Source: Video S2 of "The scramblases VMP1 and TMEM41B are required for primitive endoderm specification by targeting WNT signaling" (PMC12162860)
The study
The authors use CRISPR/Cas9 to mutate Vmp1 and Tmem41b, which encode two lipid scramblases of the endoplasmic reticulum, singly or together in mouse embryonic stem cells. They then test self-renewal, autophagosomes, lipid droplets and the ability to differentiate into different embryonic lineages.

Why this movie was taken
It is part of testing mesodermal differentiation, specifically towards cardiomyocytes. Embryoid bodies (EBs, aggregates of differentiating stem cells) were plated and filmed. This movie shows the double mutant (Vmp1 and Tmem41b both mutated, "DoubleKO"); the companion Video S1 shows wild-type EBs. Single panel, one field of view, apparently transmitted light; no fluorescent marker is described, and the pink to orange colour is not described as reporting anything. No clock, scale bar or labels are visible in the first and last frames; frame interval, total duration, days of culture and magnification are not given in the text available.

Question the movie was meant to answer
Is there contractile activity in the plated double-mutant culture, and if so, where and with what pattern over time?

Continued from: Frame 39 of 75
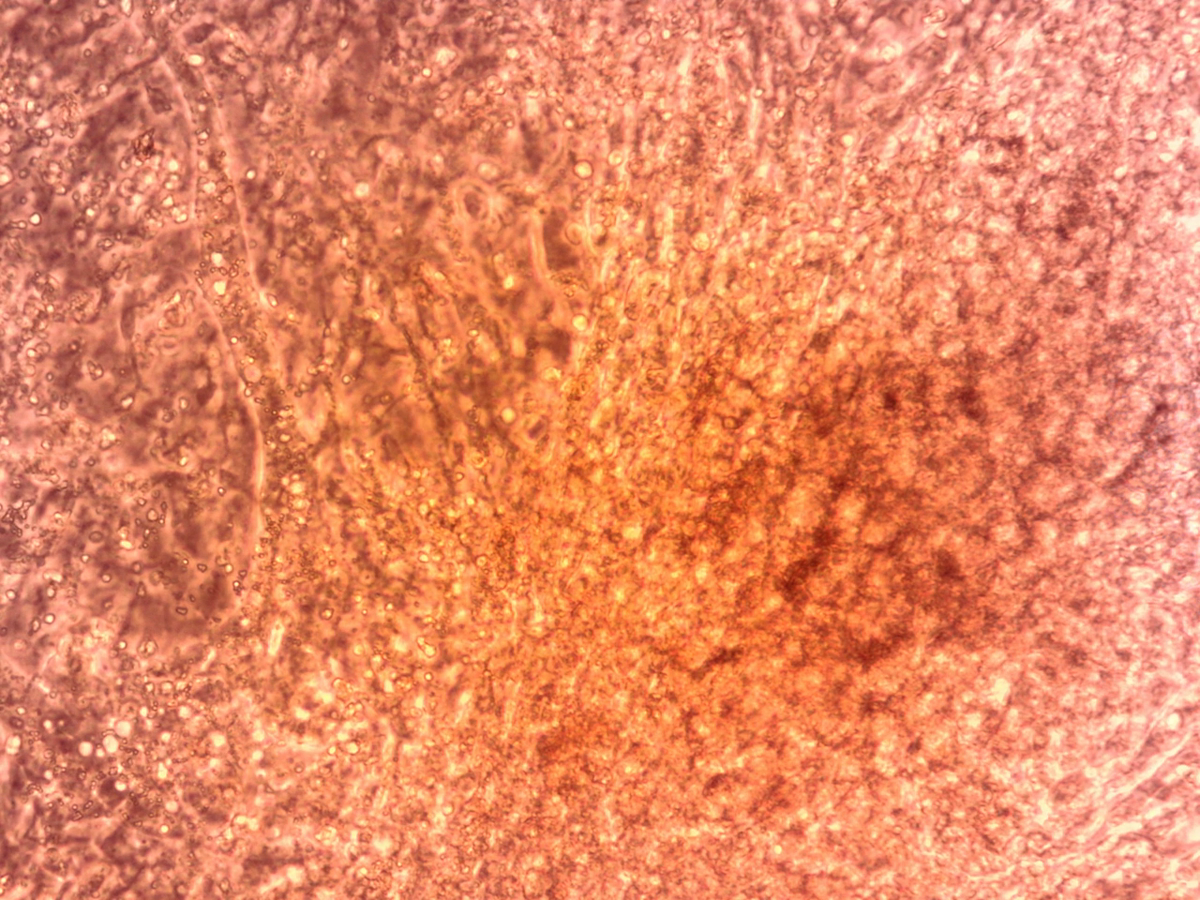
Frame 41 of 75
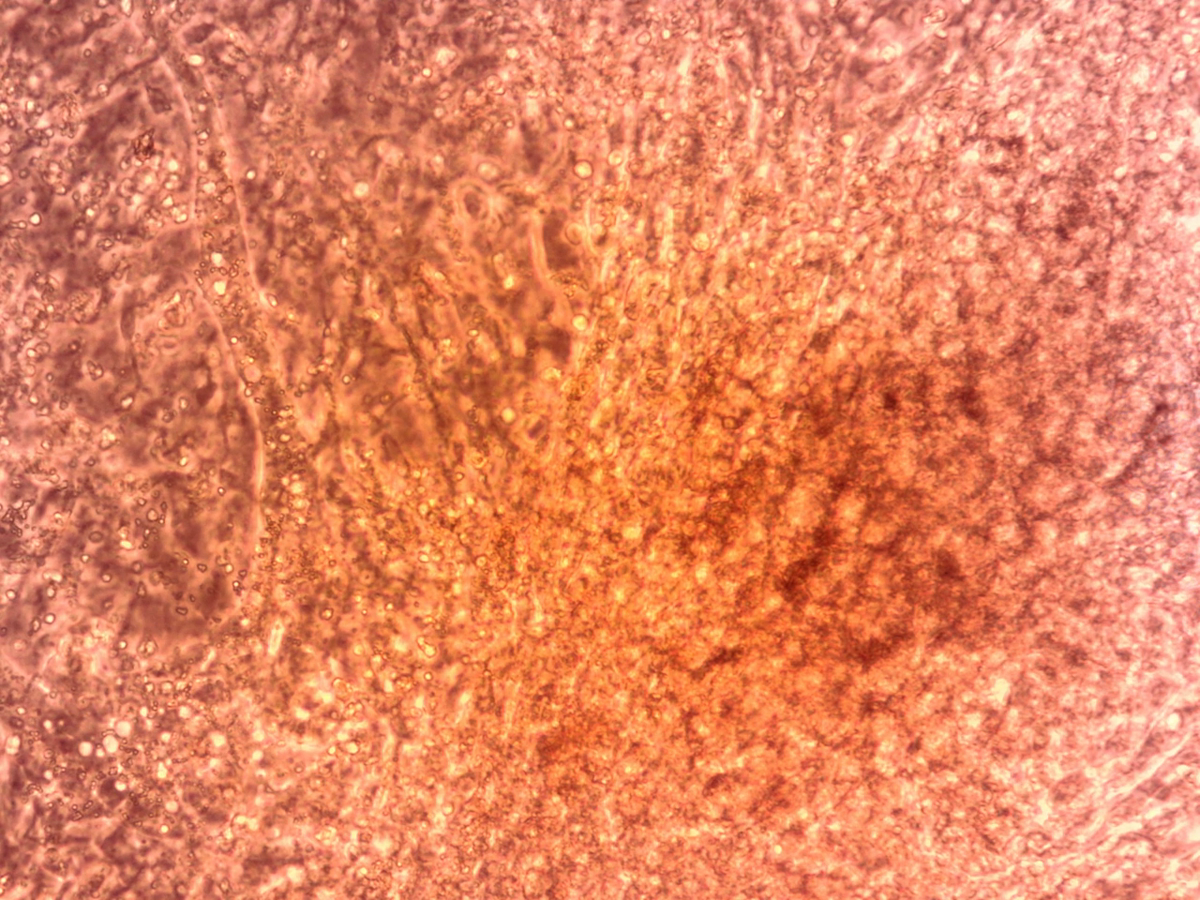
The double-mutant patch rests through these two frame steps. The core's strands and spots, the flank, the elongated cells, both borders of the cleft and its rounded bodies all keep their positions. Slight differences in the sharpness of the lower core spot move no landmark, so they are not the start of a contraction.

Nine frames have passed since the third beat, and the earlier gaps were ten and thirteen frames, so the pacemaking cells are probably still drifting toward threshold. As in other spontaneously beating cardiomyocyte patches, most of the cycle is spent relaxed, with shortening filling only a small part of it.

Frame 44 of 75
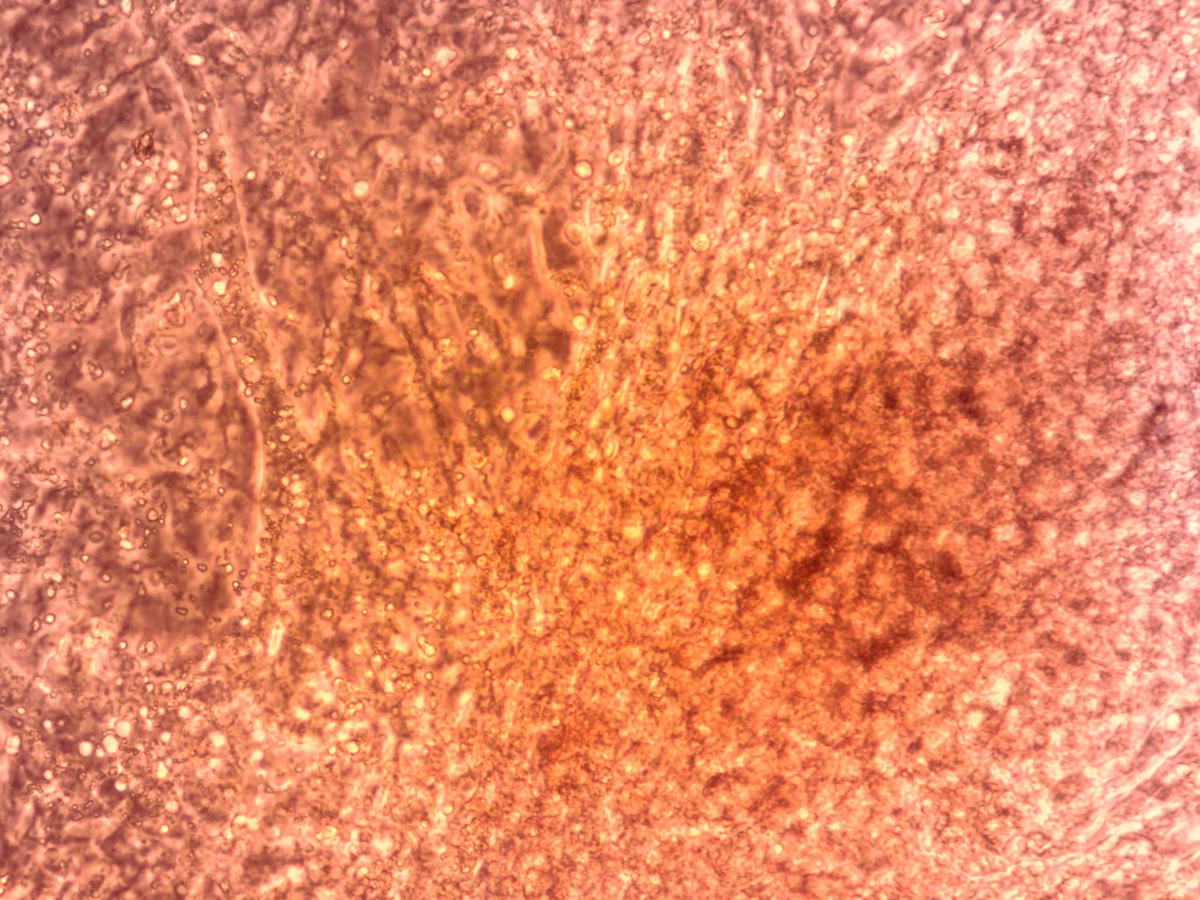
The double-mutant patch beats a fourth time at frame 44, twelve frames after the third. After two still frames the core slides away from the cleft by slightly more than 0.2% of the field width, the flank is drawn toward it by a little less, and tissue on the core's cleft side is pulled in as well. The dark strands sharpen into clumps and the lower spot broadens and tilts. Elongated cells nearest the core give slightly, while those farther away, the cleft borders and the rounded bodies keep their places.

This is the pull of a local motor on an elastic sheet: landmarks converge on the zone between core and flank, and displacement fades with distance. The beats are of similar strength, so the contractile cells recover enough calcium and tension between firings to do the same work each time. Heart muscle is the likeliest source of such a spontaneous, repeating twitch, although no marker identifies it here.

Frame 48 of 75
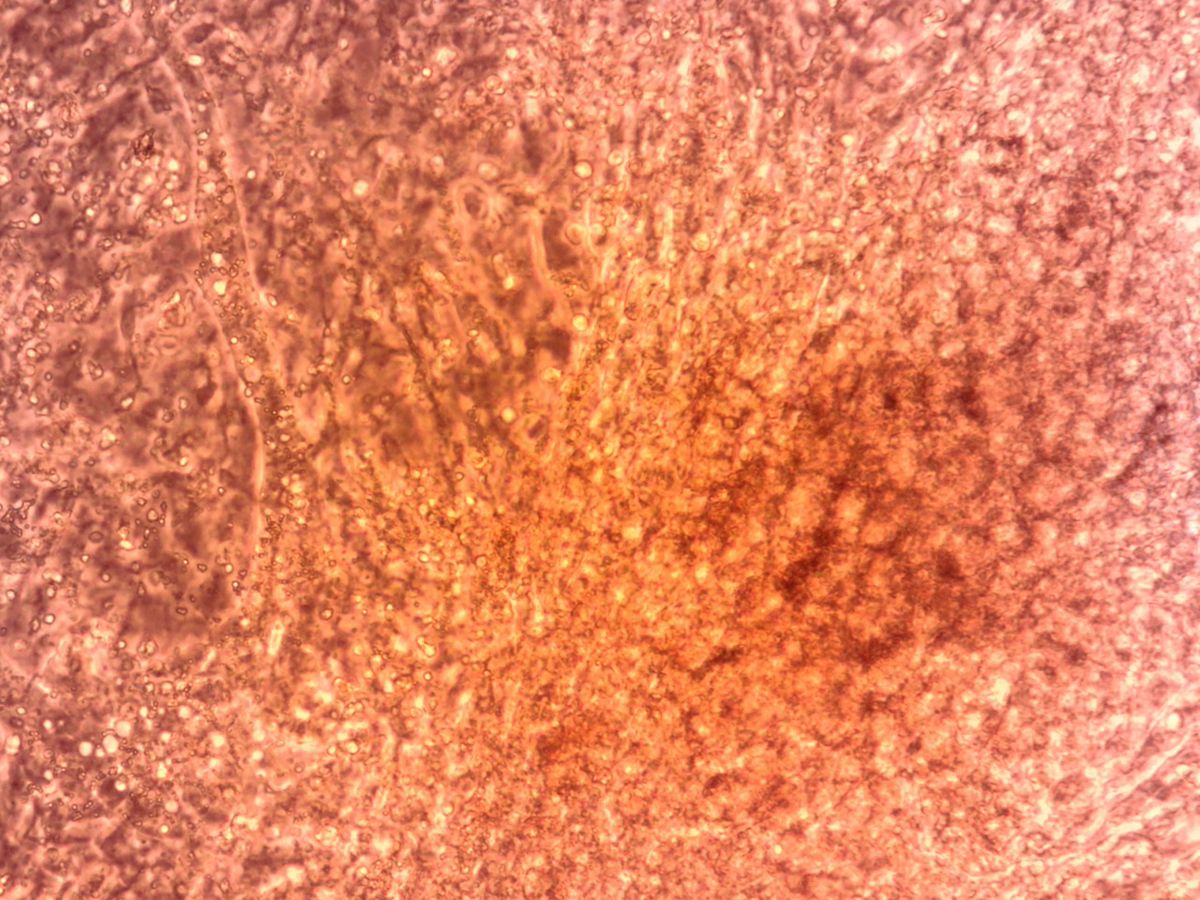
The patch relaxes within two frames of the fourth contraction. The core slips most of the way back toward the cleft by frame 45, while the flank is still clearly displaced; by frame 46 both are close to rest and they hold still to frame 48. The lower spot regains its compact shape and the dark strands their resting outline. Elongated cells, cleft borders and rounded bodies stay put.

The core again recovers before the flank, as it also contracted first in the beats where the two were caught in separate frames, so excitation probably reaches the flank late and leaves it late. In cardiomyocytes, relaxation depends on calcium clearance, mainly by SERCA. VMP1 is reported to enhance SERCA activity [PMC11294092], so slowed relaxation could be expected without it, yet here the tissue recoils within one to two frames. Calcium removal therefore works well enough to end each beat, though neither calcium nor real time was recorded.

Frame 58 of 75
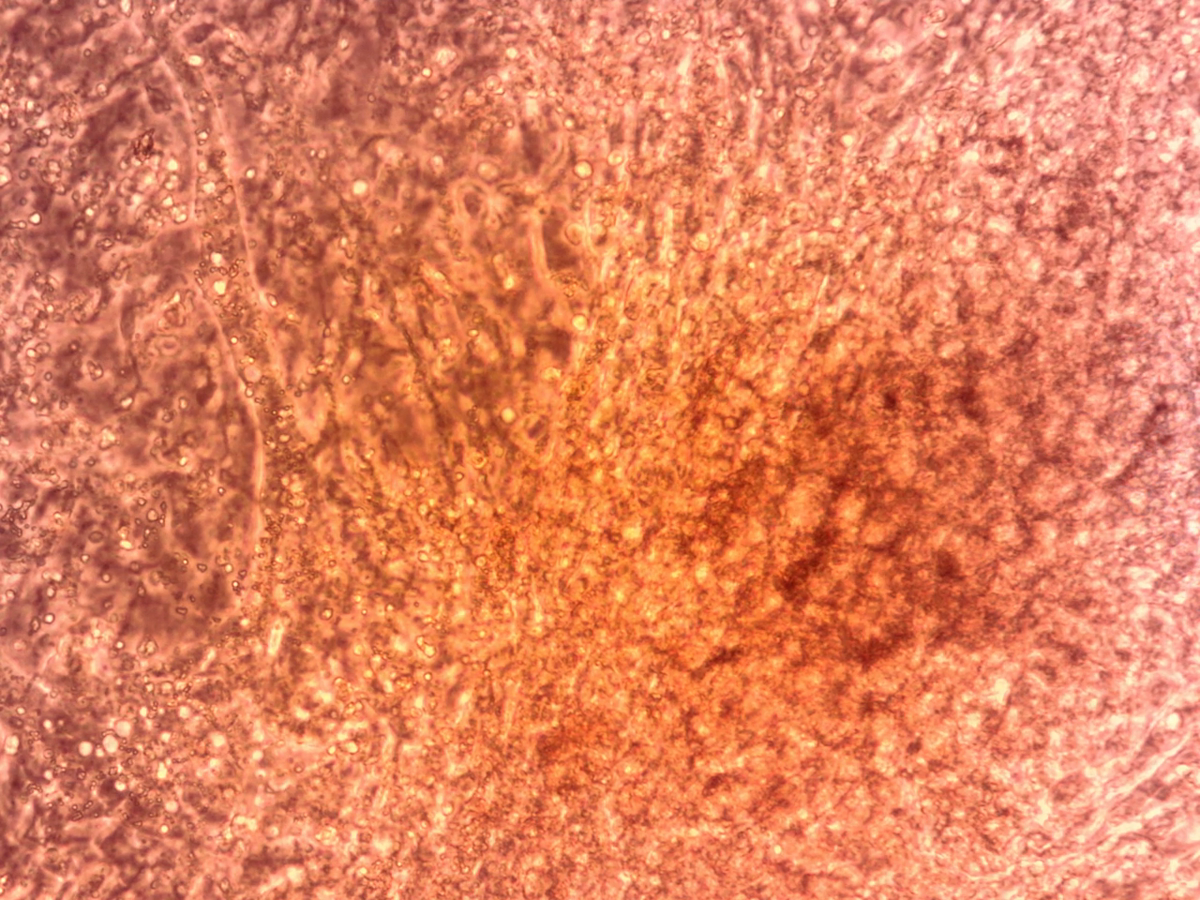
The double-mutant patch rests until frame 55 and beats a fifth time at frame 56, twelve frames after the fourth. The core slides away from the cleft by about 0.2% of the field width and starts back at frame 57, just as the flank reaches its greatest pull toward the core. Both are close to rest by frame 58. The elongated cells near the cleft, the cleft border and the rounded bodies beside it do not follow.

The core leads the flank again, which keeps the earlier reading: excitation probably starts in or near the core and reaches a second contractile group after a short delay. Gaps of ten, thirteen, twelve and twelve frames show that the patch paces itself fairly steadily. A regular rhythm implies that the pacemaking cells cycle reliably without either scramblase. Field-wide brightness also drops at frame 58, but the recoil is a shift of position and not of tone.

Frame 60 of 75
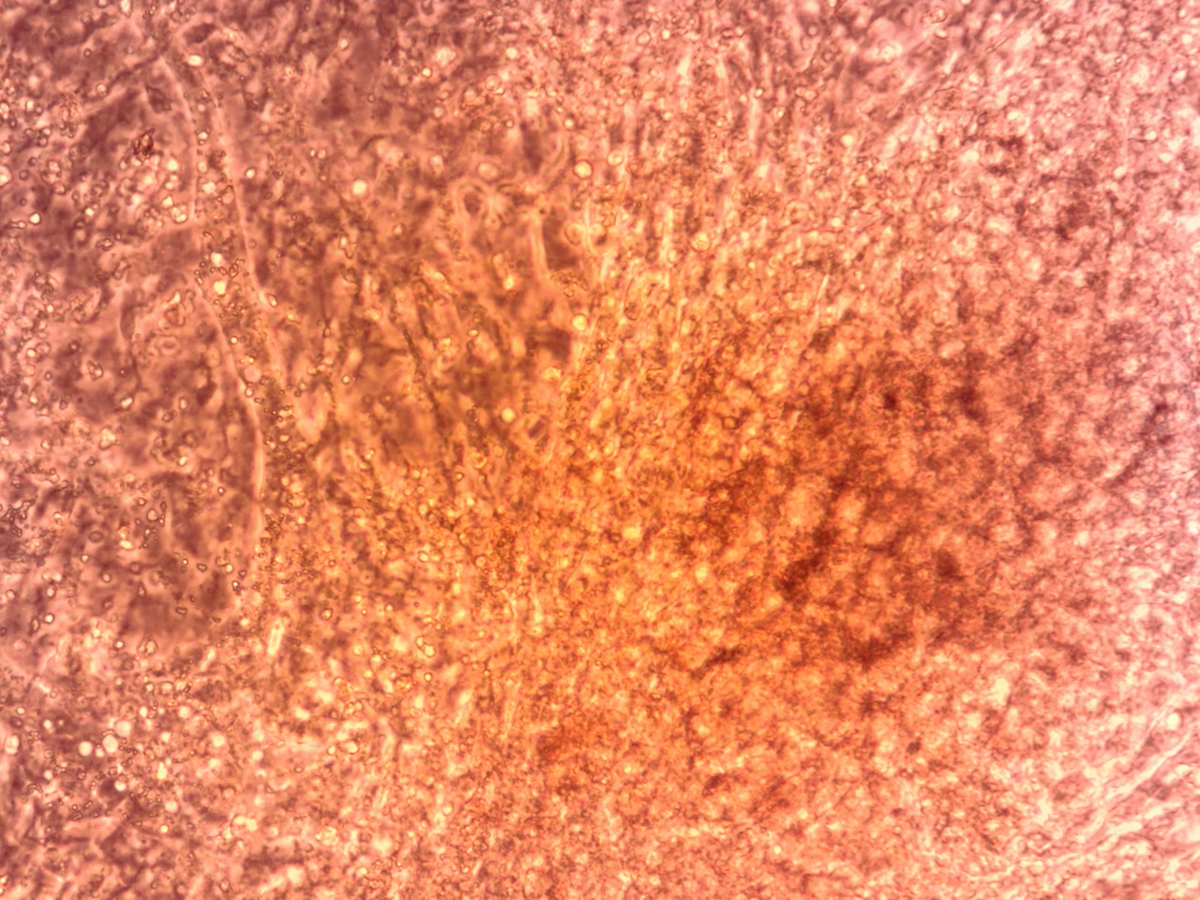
The double-mutant patch rests over these two frame steps, having just completed its fifth beat. In the core, the dark strands and compact lower spot keep their places; the flank is still too. Around the lower end of the cleft, the sheet border, the bright rod-like cell or fragment beside it and the scattered round bodies hold their spacing. The field brightens at frame 60, but no landmark moves with it, so it is an exposure change and not thinning or relaxing tissue.

A still phase right after a beat is expected in a self-pacing cardiomyocyte patch, which stays refractory for a time and then depolarises slowly. No after-contraction follows, so calcium is probably not leaking from the store enough to trigger an extra beat.

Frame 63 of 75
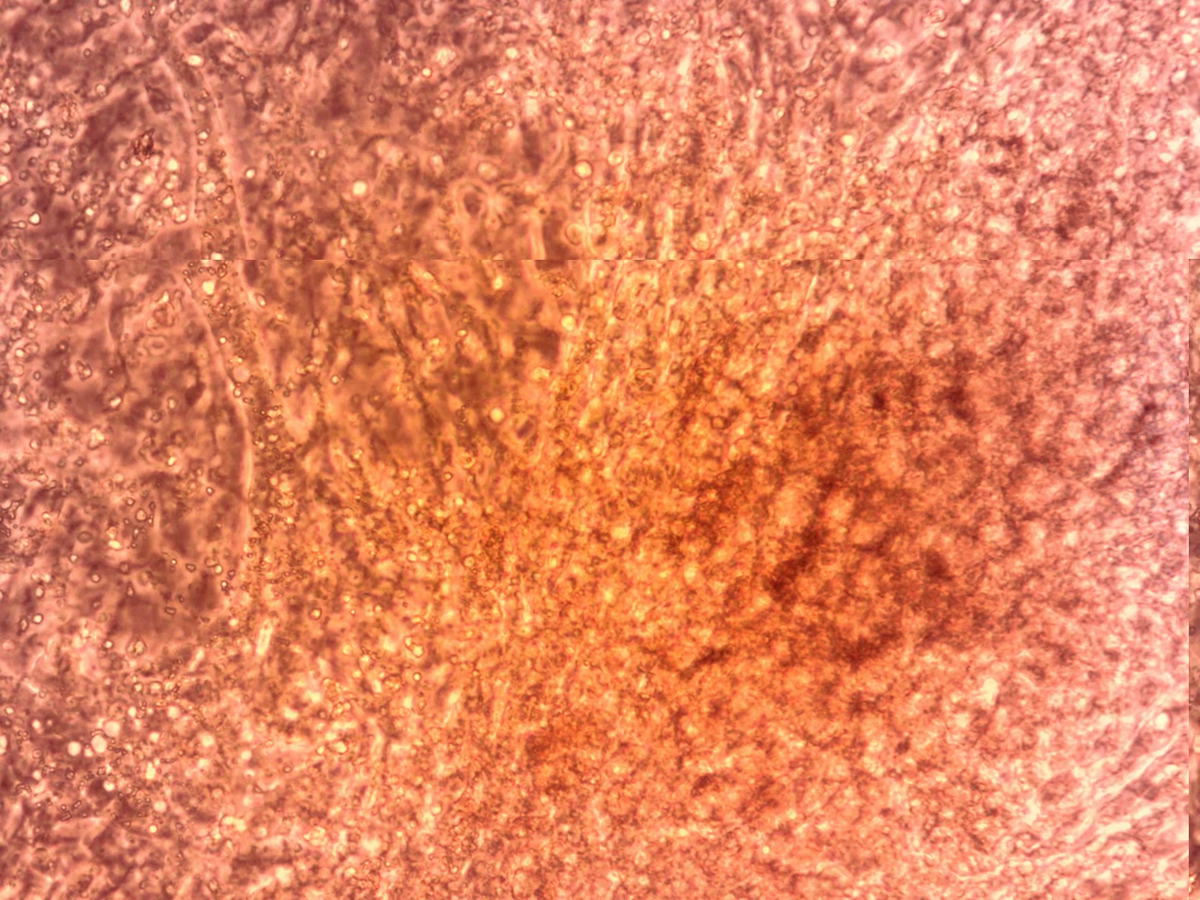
The double-mutant patch is still between beats. It stays quiet through frames 61 and 62. At frame 63 the core, the elongated cells and the lower cleft border all jump sideways together, below a straight line that cuts across cells, which is a fault in the recorded image. The jump is about 1% of the field width everywhere below the line, several times larger than any beat. Within the jumped part, the paired upper spots, the lower spot and the dark strands keep their resting spacing and shape. Shortening cardiomyocytes instead pull tissue toward themselves, with displacement fading with distance.

The fault does not touch the reading of the beats, which were confined to the core and its flank, moved these two regions in different directions, and left the cleft still. Seven frames have passed since the fifth beat began, so rest is what the rhythm so far would lead one to expect.

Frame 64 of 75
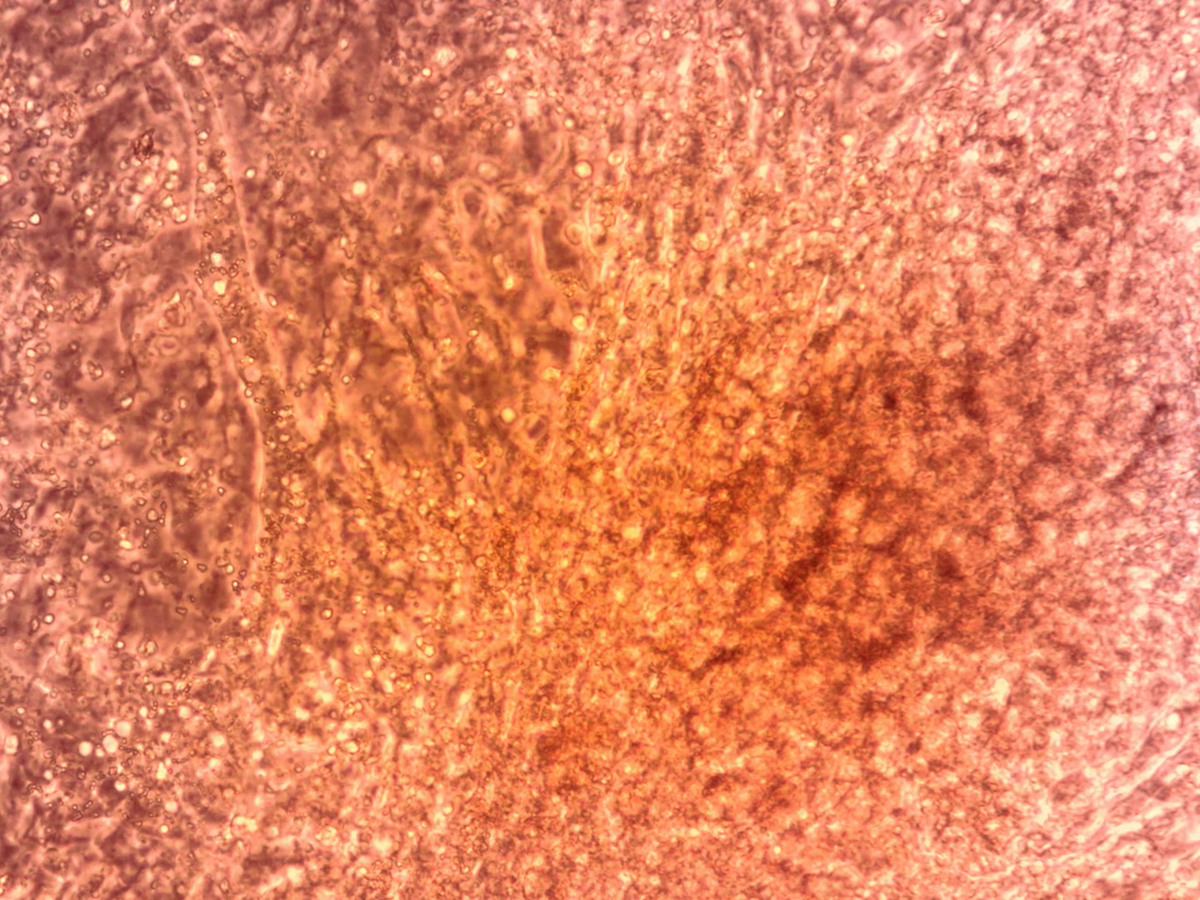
The double-mutant outgrowth is still at rest, and the apparent recoil in this step is not relaxing muscle. The core, elongated cells and lower cleft border all return together by the same distance, and the sheet edge again runs unbroken across the line that split it at frame 63, so this simply undoes the recording fault. A relaxing patch is carried back by its stretched neighbours, with the largest movement near the patch and less farther away, as in the five beats so far.

Once that common shift is set aside, the core's paired upper spots, lower spot and dark strands keep their shape and spacing, and the rounded bodies by the cleft hold their arrangement. The patch is in the resting part of its cycle, eight frames after its last beat began.

